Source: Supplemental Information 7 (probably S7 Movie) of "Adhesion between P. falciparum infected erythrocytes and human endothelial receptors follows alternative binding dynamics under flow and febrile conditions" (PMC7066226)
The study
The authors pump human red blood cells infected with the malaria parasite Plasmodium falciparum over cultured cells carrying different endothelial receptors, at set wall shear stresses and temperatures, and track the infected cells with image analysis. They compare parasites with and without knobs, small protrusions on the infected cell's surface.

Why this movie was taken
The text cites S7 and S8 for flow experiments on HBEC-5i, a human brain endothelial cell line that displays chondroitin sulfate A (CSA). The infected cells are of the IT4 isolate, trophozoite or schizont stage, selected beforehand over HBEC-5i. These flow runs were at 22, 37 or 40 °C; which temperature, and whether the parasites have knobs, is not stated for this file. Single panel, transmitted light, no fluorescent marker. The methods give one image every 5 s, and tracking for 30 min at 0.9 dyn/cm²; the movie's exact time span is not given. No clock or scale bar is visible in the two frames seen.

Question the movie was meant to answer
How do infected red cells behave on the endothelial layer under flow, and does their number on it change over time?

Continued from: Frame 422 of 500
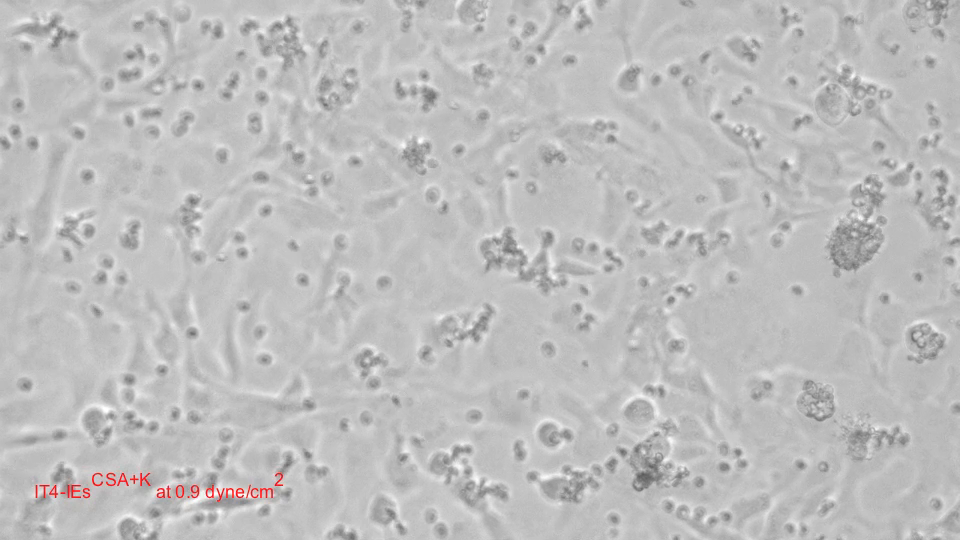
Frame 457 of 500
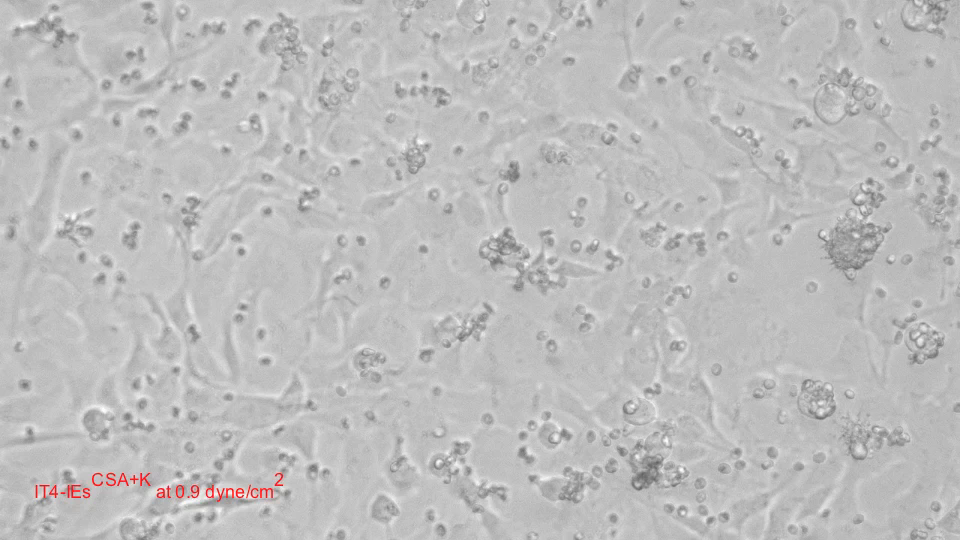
Infected red cells already held on the endothelium now act as catch points for cells and groups arriving from upstream. On the upstream layer, a single reaches an endothelial process at frame 440 and lies against a long-held pale infected cell by 441. It stays there through 457, while other arrivals touch and leave. It may come from a pair seen just upstream at 439.

Farther downstream, a clump can be followed from frame to frame. It touches beside a granular endothelial body at 445, moves about five cell diameters by 446, and reaches a single on an endothelial margin at 447. It packs around that single by 448 and holds through 457. It moved too fast for the creeping seen elsewhere, so it was probably tumbling along the layer with few bonds until it hit the held cell. Red-cell cohesion, slower flow behind a held cell, or locally dense CSA could all explain these stops.

A short chain also lands by 436, creeps, then compacts by 457. Sharper focus restores the rounded mid-layer cell's outline, so its earlier apparent loading was probably partly defocus. Total number rises little over this interval.

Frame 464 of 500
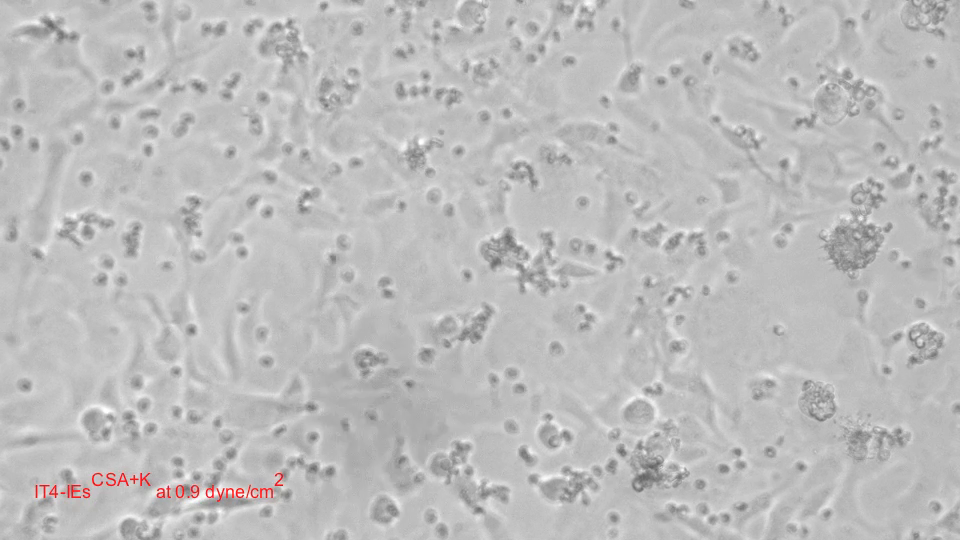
A held infected cell captures a newcomer on the lower endothelium, again in steps that can be followed. A single that has kept its place since frame 457 gains a neighbour on its upstream side at 462. By 463 the newcomer lies against its flank, and the pair is still there at 464. This strengthens the catch-point idea: the newcomer probably slowed in the disturbed flow around the held cell, then was kept by local CSA or red-cell cohesion. A companion of another single beside the nearby process has gone by 462, so loss continues as well.

The clump on the upstream edge of the mid-layer holds until 462, then by 463 has shifted about one cell diameter downstream and opened into an arch, probably as some of its bonds failed together. Farther upstream, a compact clump becomes a chain, by spreading or gaining members.

The denser look upstream at 464 is mostly defocus; these few frames are too short to show a change in number. The shadow at 464 is probably another body passing above. The collapsed endothelial cell stays anchored.

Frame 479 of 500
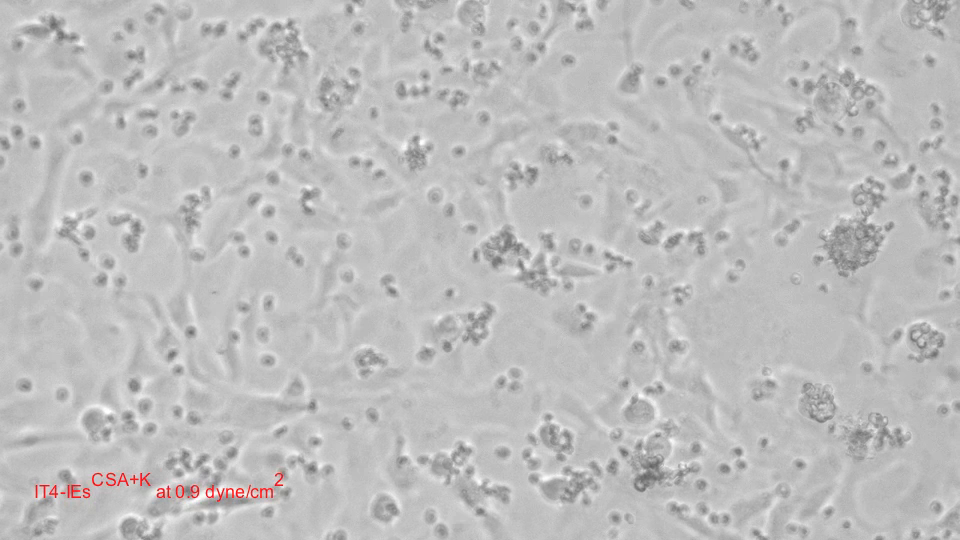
Grip on the endothelium is sharply divided: infected cells already bound mostly stay, while newcomers in the same patch rarely do. Around the elongated process, four singles and a close pair keep their places throughout. Three extra singles appear among them at frame 474 and are gone by 477, and one beside the cell captured on the process at 477 has left by 479. The newcomers probably form too few VAR2CSA–CSA bonds before drag removes them, though some may be uninfected red cells.

Groups again fare differently. The lower rounded endothelial cell carries more red cells from about 476, which cover much of its smooth outline by 479, either new arrivals or a rearranged load. Upstream, one clump loses its downstream arm between frames 467 and 470 as the next gains an extension reaching toward it, so cells probably moved across together.

A bright body beside another rounded cell at 474 is gone by 477, probably a passing detached cell. The gap stays almost empty and the collapsed cell anchored. Though most newcomers leave, the few that stay add up, and held cells rise slightly.

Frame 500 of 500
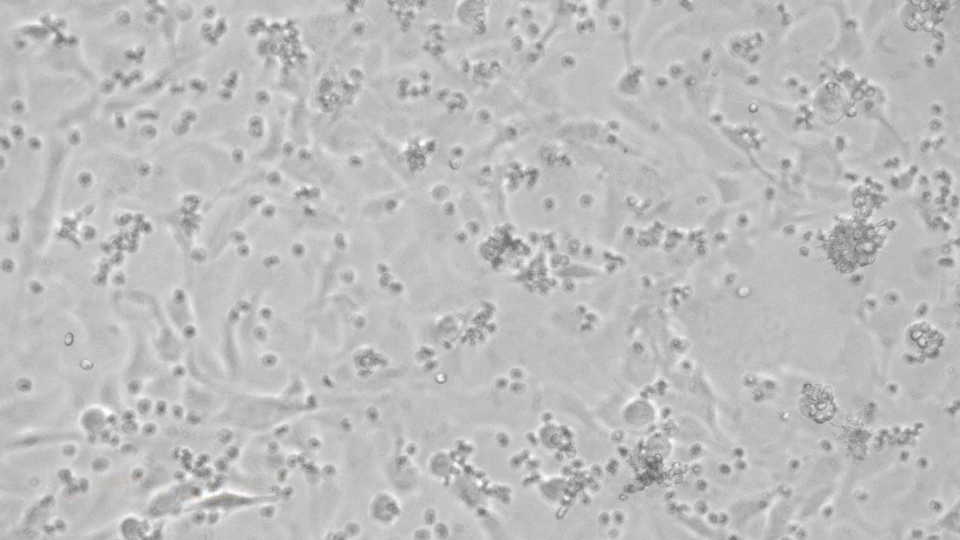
Groups of infected cells keep moving between endothelial sites as the movie ends. On the upstream layer, a small group appears just downstream of a held cluster by frame 481, slides past a held single at 484, touches an arch-shaped clump by 489, and merges with it by 493. Together with singles already held nearby, they form a chain that lasts through 500. This looks like a short roll followed by capture, and it supports the catch-point idea; red-cell cohesion, sheltered flow or dense CSA could all contribute.

Downstream, the red cells already trailing from the granular endothelial body beside the beaded one are compacted at frame 486, then drawn into a downstream line by 489 that remains, probably dragged out but still held by one another or by CSA.

The singles beside the elongated process mostly hold while others exchange. Bright, sharply outlined bodies at 500 are probably unbound or weakly bound cells. Nothing stays in the middle of the gap, whose upstream border can no longer be made out, and the collapsed cell stays anchored. Held cells are now about twice as many as at the start, so slow net capture continues beneath the turnover.

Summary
Pumped flow brings infected red cells to HBEC-5i endothelium, where probable VAR2CSA-CSA bonds oppose drag (caption: CSA+K, 0.9 dyn/cm², probably knobby parasites). Cells with enough bonds hold; most newcomers touch for one frame and leave; a few creep or roll downstream. A preformed aggregate arrives at frames 15-16, lodges, and shifts by 24. An endothelial cell recoils at frames 43-48, then blebs but stays anchored beside a gap. Its neighbour's upstream edge later fades and creeps slightly inward, probably thin spreading. A clump rolls and breaks up at 154-192, leaving cells behind; a single glides, stops and slips about five diameters at 295-324. Held cells catch others, most clearly at 372-374, 440-441, 445-448 and 462-463, with a merger by 493. Through all this, held cells roughly double. About every ninth frame repeats the one before, leaving about 445 distinct images. At 5 s each that is about 37 minutes, still longer than the stated 30, so times are uncertain.

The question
The movie answers well for this one condition. Infected cells show firm holding, creeping, brief contact, stop-and-go rolling and group capture. Their number does rise: red-cell-sized bodies that stay put for several frames go from about 150 in frames 1-20 to 170 near 100, 230 near 235, 250 near 310 and 320 at the end. The count includes some endothelial granules and undercounts clumps, but the rise survives comparing only equally focused frames. Growth is fairly steady, with a lull near 235-288 and no clear plateau. Arrivals therefore exceed losses although most contacts fail. A companion movie labelled CSA-K at the same stress shows far fewer bound cells and only a small increase, as expected if knobs help. It also starts with fewer and may differ in cell supply and magnification, so the pair is suggestive only. Temperature and CSA dependence are not tested here.

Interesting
1. Infected cells gather at held cells and on downstream sides of rounded endothelial cells. Bound cells may recruit others through slower flow, red-cell cohesion or dense CSA. Fairly sure of the capture events, unsure of the cause. Test: track capture distances against a random-arrival model, vary shear, block with soluble CSA, and check for clumping in suspension.

2. Adhesion is patchy between endothelial cells. The gap keeps no cells in its centre, but very flat endothelium beside it stays equally empty, while another flat patch upstream fills. Missing CSA could explain the gap, yet intact cells may also differ in CSA or in local flow. Fairly sure of the pattern. Test: stain CSA, treat with chondroitinase, make scratch gaps, and map binding cell by cell.

3. An endothelial cell collapses and blebs while carrying infected cells, and others look already collapsed. Parasite contact could promote this, or shear and poor culture health could. Rounded and beaded endothelial cells also appear in the CSA-K companion with few infected cells, which favours culture health. Low confidence in any causal link. Test: run uninfected cells at equal shear, with annexin V and caspase reporters, and ask whether load predicts collapse.

